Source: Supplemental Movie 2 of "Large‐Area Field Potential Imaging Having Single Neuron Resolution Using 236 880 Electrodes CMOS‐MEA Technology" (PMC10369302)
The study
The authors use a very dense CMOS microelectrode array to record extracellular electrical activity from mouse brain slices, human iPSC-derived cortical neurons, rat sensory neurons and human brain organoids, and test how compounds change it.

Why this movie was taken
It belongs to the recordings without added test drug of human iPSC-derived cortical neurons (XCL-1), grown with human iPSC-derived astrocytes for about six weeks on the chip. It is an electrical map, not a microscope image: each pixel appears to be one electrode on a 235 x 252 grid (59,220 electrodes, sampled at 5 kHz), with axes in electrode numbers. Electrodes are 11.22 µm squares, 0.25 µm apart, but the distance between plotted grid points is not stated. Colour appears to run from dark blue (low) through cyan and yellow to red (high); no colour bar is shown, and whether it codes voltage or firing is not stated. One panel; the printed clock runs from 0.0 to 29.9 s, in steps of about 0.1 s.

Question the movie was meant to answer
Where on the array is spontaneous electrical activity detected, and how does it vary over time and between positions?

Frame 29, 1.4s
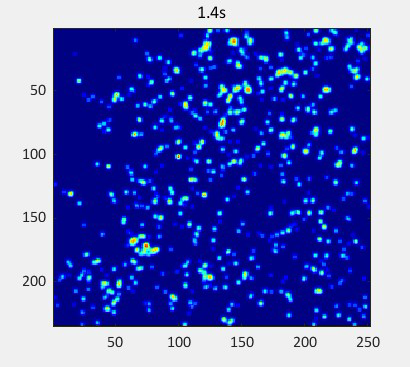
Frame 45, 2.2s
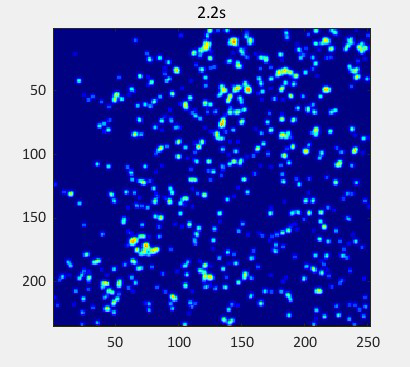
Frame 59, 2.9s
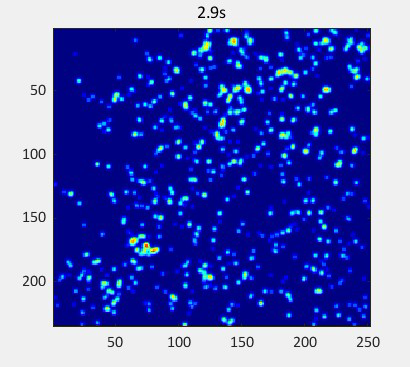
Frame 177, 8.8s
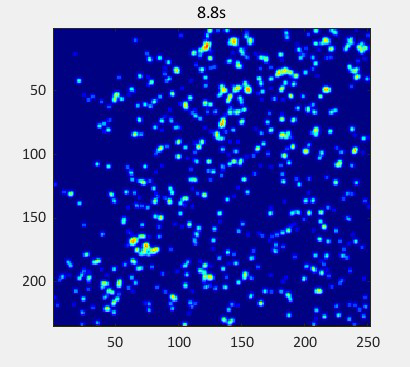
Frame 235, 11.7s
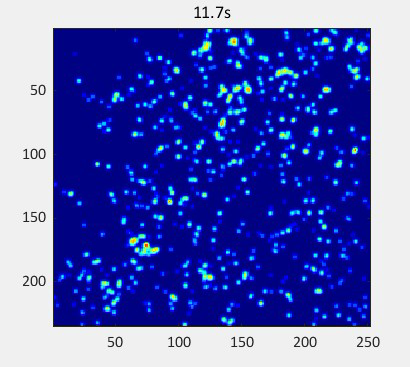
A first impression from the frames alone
A neuron or small group that fires in long trains between network events and seems to drop out at their peaks. Seen: trains or firing at about 0.95-1.6, 4.2, 13.7-14.55, 18.8, up to 23.1 and 26.8-27.8 s. The site looks unraised in the sheets near peaks (0.8, 6.8, 26.4 s). Its trains start just after a peak or stop shortly before the next steep rise, as at 14.55 and 23.1 s. The notes call it partly independent; an opposite phase preference is a stronger reading. Inference: it could be inhibited during events, enter depolarization block, be released by falling inhibition afterwards, or be a pacemaker-like cell reset by events. Reduced spike amplitude in a fast burst could also hide its firing.

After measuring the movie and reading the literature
One site fires after network bursts, not during
In a dish of human neurons that burst together about every 3 seconds, one recording site was quiet at all 11 burst peaks and fired six trains of about one second, four of them starting within a quarter of a second after a peak and two in mid-cycle.

What could not be tested comes first. Without sorted spikes, spike amplitudes, cell identity or a drug at this site, no cause can be shown, and true silence at the peaks cannot be separated from weak firing below detection.

This human neuron culture produces a network event about every 2.9 s, eleven in the movie. The question was whether one site fires between events and is absent at their peaks.

The pattern is real. At column 99, row 101 there are six trains of 0.65-1.1 s, each with an onset overshoot and a lower plateau, as an adapting neuron would give. The footprint is nearly identical in all six, so one source is likely. At 11 of 11 peaks the site stays within about 5 units of baseline, against plateaus of 33-52. A rise of about 3 units at peaks remains.

Two corrections are needed. The site is not simply a between-event unit: 4 of 6 trains begin 0.15-0.25 s after a peak, while the event is decaying, and 2 begin in mid-cycle. And no train is cut by a peak. The two mid-cycle trains end as the next event begins to rise, but another train lasted as long with no event approaching.

The lock to events is loose: 7 of 11 peaks have no prompt train. Post-peak onsets exceed random placement (P=0.0002, window chosen afterwards) and so does peak avoidance (P=0.01), but among 112 sites tested for avoidance only 2 pass p<0.02, as chance predicts. Some support comes from other sites: 8 of 166 met a late criterion, without a shuffled control, and one responds after 10 of 10 fully seen peaks.

Late recruitment is my best reading, at about 45%; inhibition with release and an intermittent burster remain open. Recovery from adaptation does not explain why events 138 and 194 were skipped. Depolarization block is unlikely because no firing is seen before the quiet.

Figures 4, 5, 6 and S1 and the supplement give rasters, pairwise 'inhibitory' scores and burst averages, but no burst phase of single units. No other movie shows this culture over seconds. The nearest paper opened reports cortical units negatively coupled to their population in vivo. What is left as new is one example in one human culture.

Two sites that respond after the same alternate events are a lead only: 3 of 174 sites alternate, 1.4 expected. The raw 5 kHz recording, sorted before and after picrotoxin, would test both points.

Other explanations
1. Inhibition during the event, then release (may combine with the above): about 25% as main cause. For: both mid-cycle trains end 1-3 frames before the next event reaches 20% of its rise (293 vs 296, 464 vs 465), 2 of 2 cases; the paper infers functional GABA-A receptors in these cultures. Against: the train at 537-557, not followed by a rise, lasted as long (21 frames), so truncation is not needed. No drug test at this site.
2. Intermittent burster or pacemaker with partly chance timing: about 25%. For: 2 of 6 mid-cycle trains, 7 of 11 peaks without a prompt train, avoidance no commoner across sites than chance. Against: onset clustering P=0.0002, though chosen after the fact.
3. Firing hidden at peaks by small spikes or by the display: about 10%. For: +3 rise at peaks; unstated quantity; paper's spike threshold +/-80 microvolts. Against: most strong sites rise at the peaks on the same display.
4. Depolarization block: about 5%. No firing is seen on the rise that would lead into block; small spikes could escape.
5. Compression, neighbour bleed or repeated frames: under 3%.
The percentages overlap because mechanisms can combine.

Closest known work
Nearest opened: PMC6450901 (passages). Population coupling of rat motor cortex units is most often positive but negative in some. Same: units that do not follow their population. Differs: in vivo, not tied to culture bursts, no post-peak trains in the passages read. Left as new: one descriptive example, in a human iPSC culture, of post-peak trains of about 1 s.
PMC10369302 (source, opened): pairwise negative Z scores, no burst phase found.
PMC3434456 (passages): firing of identified GABA neurons in mouse cultures through up-states; 1-2 continuously firing units per network were disregarded; no post-peak trains in the passages read.
PMC5808224 (passages): model where adaptation ends network bursts; a possible mechanism, but for fully synchronised neurons.
PMC11555060 (passages): bursts change the latency of evoked responses in rat cultures; not spontaneous trains.
Not opened, search summaries only: PMC3704672 (leader neurons), PMC12295800 (interneuron depolarization block).

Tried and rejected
- Strict opposite phase: correlation with the panel mean is 0.03, not strongly negative.
- Simple travelling wave: lag unrelated to position; nearby sites range from -2.8 to +5.5 frames.
- Depolarization block: no firing seen on the rise; unlikely, not excluded.
- Two sources alternating at the site: same footprint in every train.
- Peak avoidance as proven for this site: 2 of 112 sites at p<0.02, as chance gives.
- Recovery from adaptation as the full reason for skipped cycles: does not fit events 138 and 194.
- A first measurement with a wrong row offset was redone in a check.
- Literature searches found no direct match; the search covers only openly licensed titles and abstracts.

